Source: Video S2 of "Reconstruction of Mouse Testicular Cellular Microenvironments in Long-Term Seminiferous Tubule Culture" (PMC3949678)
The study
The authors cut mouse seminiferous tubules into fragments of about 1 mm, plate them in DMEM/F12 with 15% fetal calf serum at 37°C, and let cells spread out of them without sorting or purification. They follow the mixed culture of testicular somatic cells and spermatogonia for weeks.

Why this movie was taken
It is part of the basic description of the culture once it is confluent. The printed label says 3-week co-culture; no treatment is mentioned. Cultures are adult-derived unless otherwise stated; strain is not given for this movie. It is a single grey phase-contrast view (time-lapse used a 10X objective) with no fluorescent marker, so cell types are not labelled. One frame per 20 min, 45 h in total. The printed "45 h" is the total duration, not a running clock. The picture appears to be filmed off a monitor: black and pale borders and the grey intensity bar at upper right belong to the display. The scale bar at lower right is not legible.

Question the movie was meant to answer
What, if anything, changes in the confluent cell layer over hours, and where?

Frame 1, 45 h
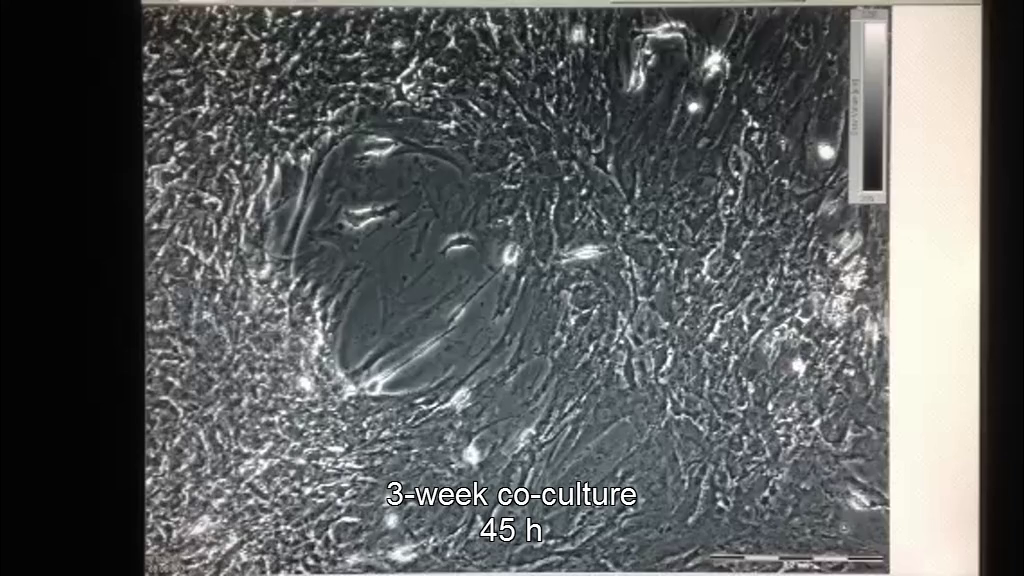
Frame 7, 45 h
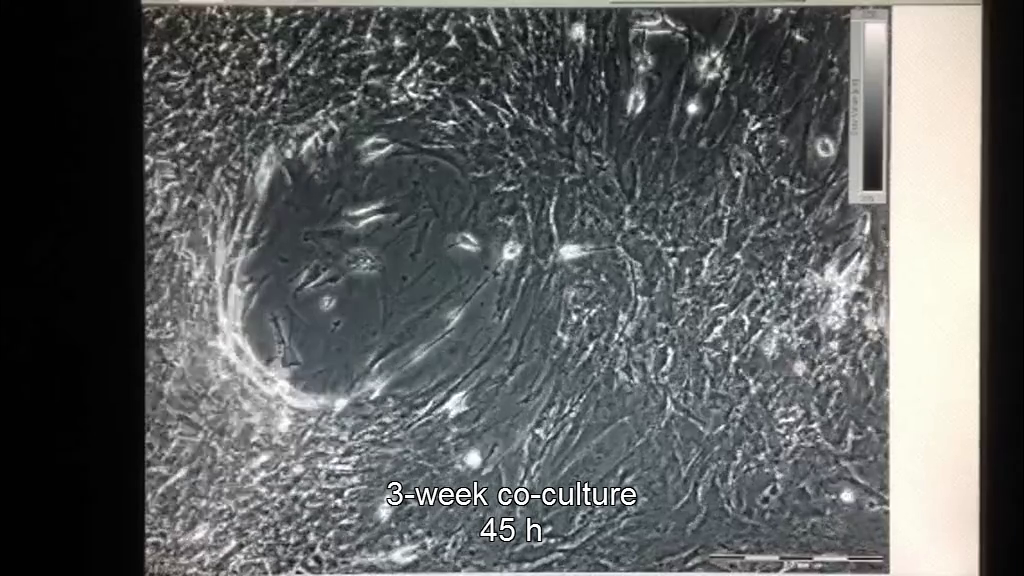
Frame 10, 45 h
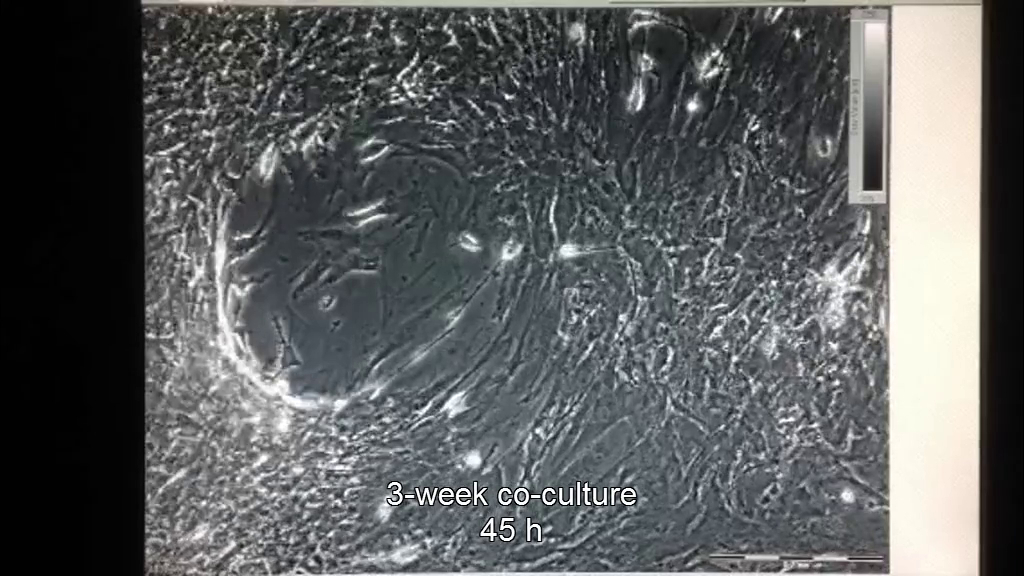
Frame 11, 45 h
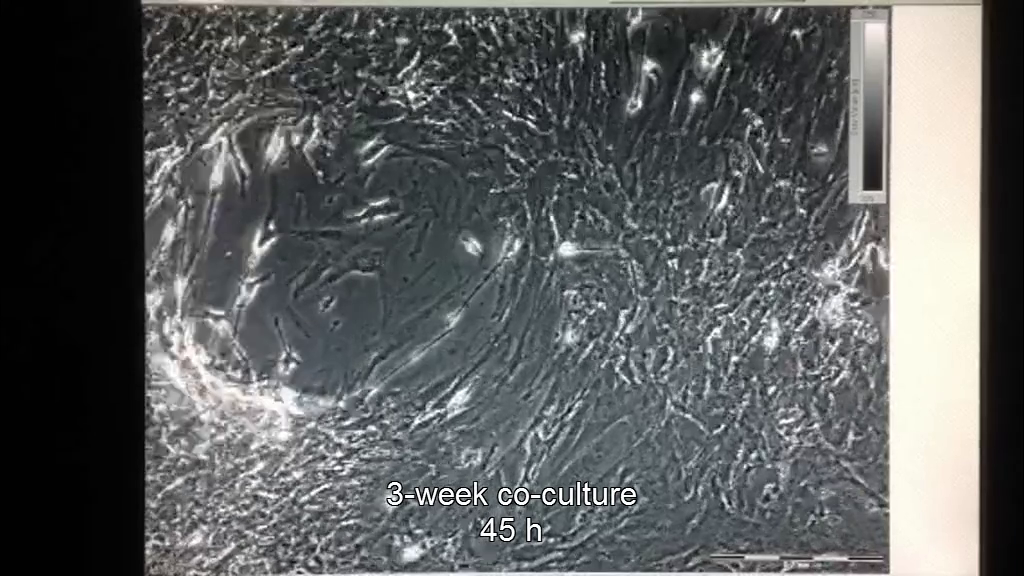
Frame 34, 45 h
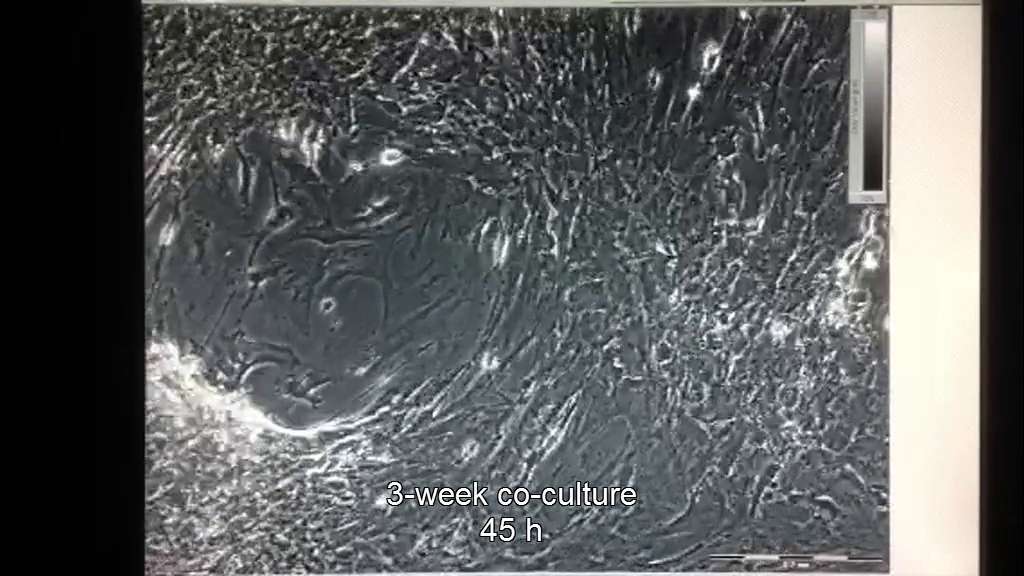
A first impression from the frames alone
The rounded territory behaves like a thin cover that collapses or tears off, possibly a fluid-filled Sertoli dome. Seen: before the margin jumps, the territory has a closed, curved rim with folds and fine lines converging on it. In the first outward slip these lines vanish and spread cells and a rounded cell become visible inside. Known: Sertoli cells secrete fluid and can form tight-junction barriers in culture, and fluid-transporting epithelia can form domes. Inference: the cover could be a dome roof that collapsed, which would mean the unsorted culture regained polarised secretion. A traction-stretched sheet would look much the same in one focal plane, so confidence is low.

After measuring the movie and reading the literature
A contracting cell sheet peels back, not a dome
In one three-week mouse testis cell culture, the edge of a dense cell sheet snapped back twice beside smooth round patches; the patches changed mainly near the torn edge, so a sheet tearing under its own tension fits better than a fluid blister collapsing, although height was never measured.

What would decide this question was not measured: the height of the patch, fluid beneath it, and the identity of the cells. The movie has one focal plane and no marker. What can be asked is whether the patch changes as a collapsing roof would require.

The event is real. Between two successive source images (file frames 2 and 6) the dense mat at lower left recoils outward, and spread cells appear where its folded margin had been. The display bar, the right-hand tissue and the patch interior move by less than a pixel. The loop images 360-362 show an earlier intact state, but several steps are missing before frame 1.

A roof over the whole left patch did not come off. Of 38 tiles inside its outline, 32 stay in place across the slip, against 35-36 in the next steps. About a fifth of the outline changes, nearly all by the moving rim. Central brightness and contrast do not jump, and the main fan line, said to vanish, persists.

The second tear, on the right, is less clear-cut and speaks partly against me. A smooth round patch stood there too, and only 7 of 20 tiles stay in place when it opens (10 allowing for shifts); losses are mostly beside the torn rim and upper edge. So in 2 of 2 tears the change is concentrated on the rim side, but in the second it covers most of the patch. A thin cover there is possible. Its contrast falls gradually over several images, with no special step at the tear.

Sheet retraction accounts for both: the second opening runs through dense textured cells, leaving strands and a bright piled rim. The left opening grows by several steps, the largest not the first, and slowly refills. In the cord movie S8 a sheet edge also draws in, though gradually. No dome was noticed in the five other movies, but none could measure height.

The authors already report that this network tears and regrows over hours and infer contractile cells, with smooth-muscle-actin cells on a retreating front. Smooth-muscle sheets elsewhere open holes crossed by strained cells that tear off, slowed by a myosin blocker. That myoid cells and myosin pull here is inference.

I put sheet recoil at 82%, a separate fluid-free film at 11%, a fluid dome at 5% and artefact at 2%. It is an ordinary, already reported event with one small detail left over.

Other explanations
1) Fluid-filled Sertoli dome whose roof collapsed: about 0.05. For: curved rims, smooth interiors and fan lines; 13 of 20 tiles of the right patch change when it opens; WT1 cells lie in slender matrices at lower density. Against: 32 of 38 tiles of the left patch persist, with steady brightness (78 to 79) and contrast (11.6 to 11.0) in its centre; change is concentrated by the torn rim in 2 of 2 events; rims move outward and openings enlarge. The tests that would decide (height map, barrier marker, transport block) were not done.
2) A separate thin film (cell or matrix), without fluid, over part of each patch: about 0.11. For: the left strip (20% of outline) and the right patch's rim side change in one step. Hardly distinguishable from the sheet's own stretched margin, which is the simpler reading.
3) Artefact (drift, refocus, splice): about 0.02. Against: static bar, stationary tissue far from each event. The loop and missing steps are real editing features but do not fall at 2->6.

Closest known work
PMC3949678 (source; opened): the same event, reported as tear and regrowth of a contractile network. Left over: round patches beside both tears, and a change concentrated at the rim side.
PMC10008632 (opened), nearest outside paper: smooth-muscle sheets open holes spontaneously at high density; the early hole may be partly covered by strained cells, which then tear off; the sheet retracts into clusters, and blebbistatin slows it. Same: sudden opening, strained cells across the gap, retraction. Different: pure smooth muscle, measured and drug-tested.
PMC10690596 (opened): epithelial domes enclosing fluid, measured by atomic force microscopy; height and lumen are what the dome reading would need and cannot be measured here.
PMC9064079 (not opened; abstract): kidney tubule domes as a sign of vectorial transport.
PMC7369266 (not opened; abstract): mouse Sertoli monolayer integrity.
Two searches for Sertoli domes returned no report; that is not proof of absence.
New after these: nothing of substance; only the local detail that stretched margins partly cover smooth patches.

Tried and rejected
My first version said the right-hand tear happened where there was no smooth round patch. That was wrong: one is plain in frames 72-82, and most of its tiles changed; I lowered my confidence. Shift-tolerant matching rescued only 3 more of 20 tiles there, so displacement alone does not explain the loss. Flow 361->2 was not used for mechanism, since steps are missing. Flow in the mat is unreliable where texture decorrelates. The smooth-area threshold also counts flat dark ground; used for timing only. In S8 smooth area rose gradually (0.03 to about 0.10), with no obvious jump. No absolute distances: the scale bar is not legible.

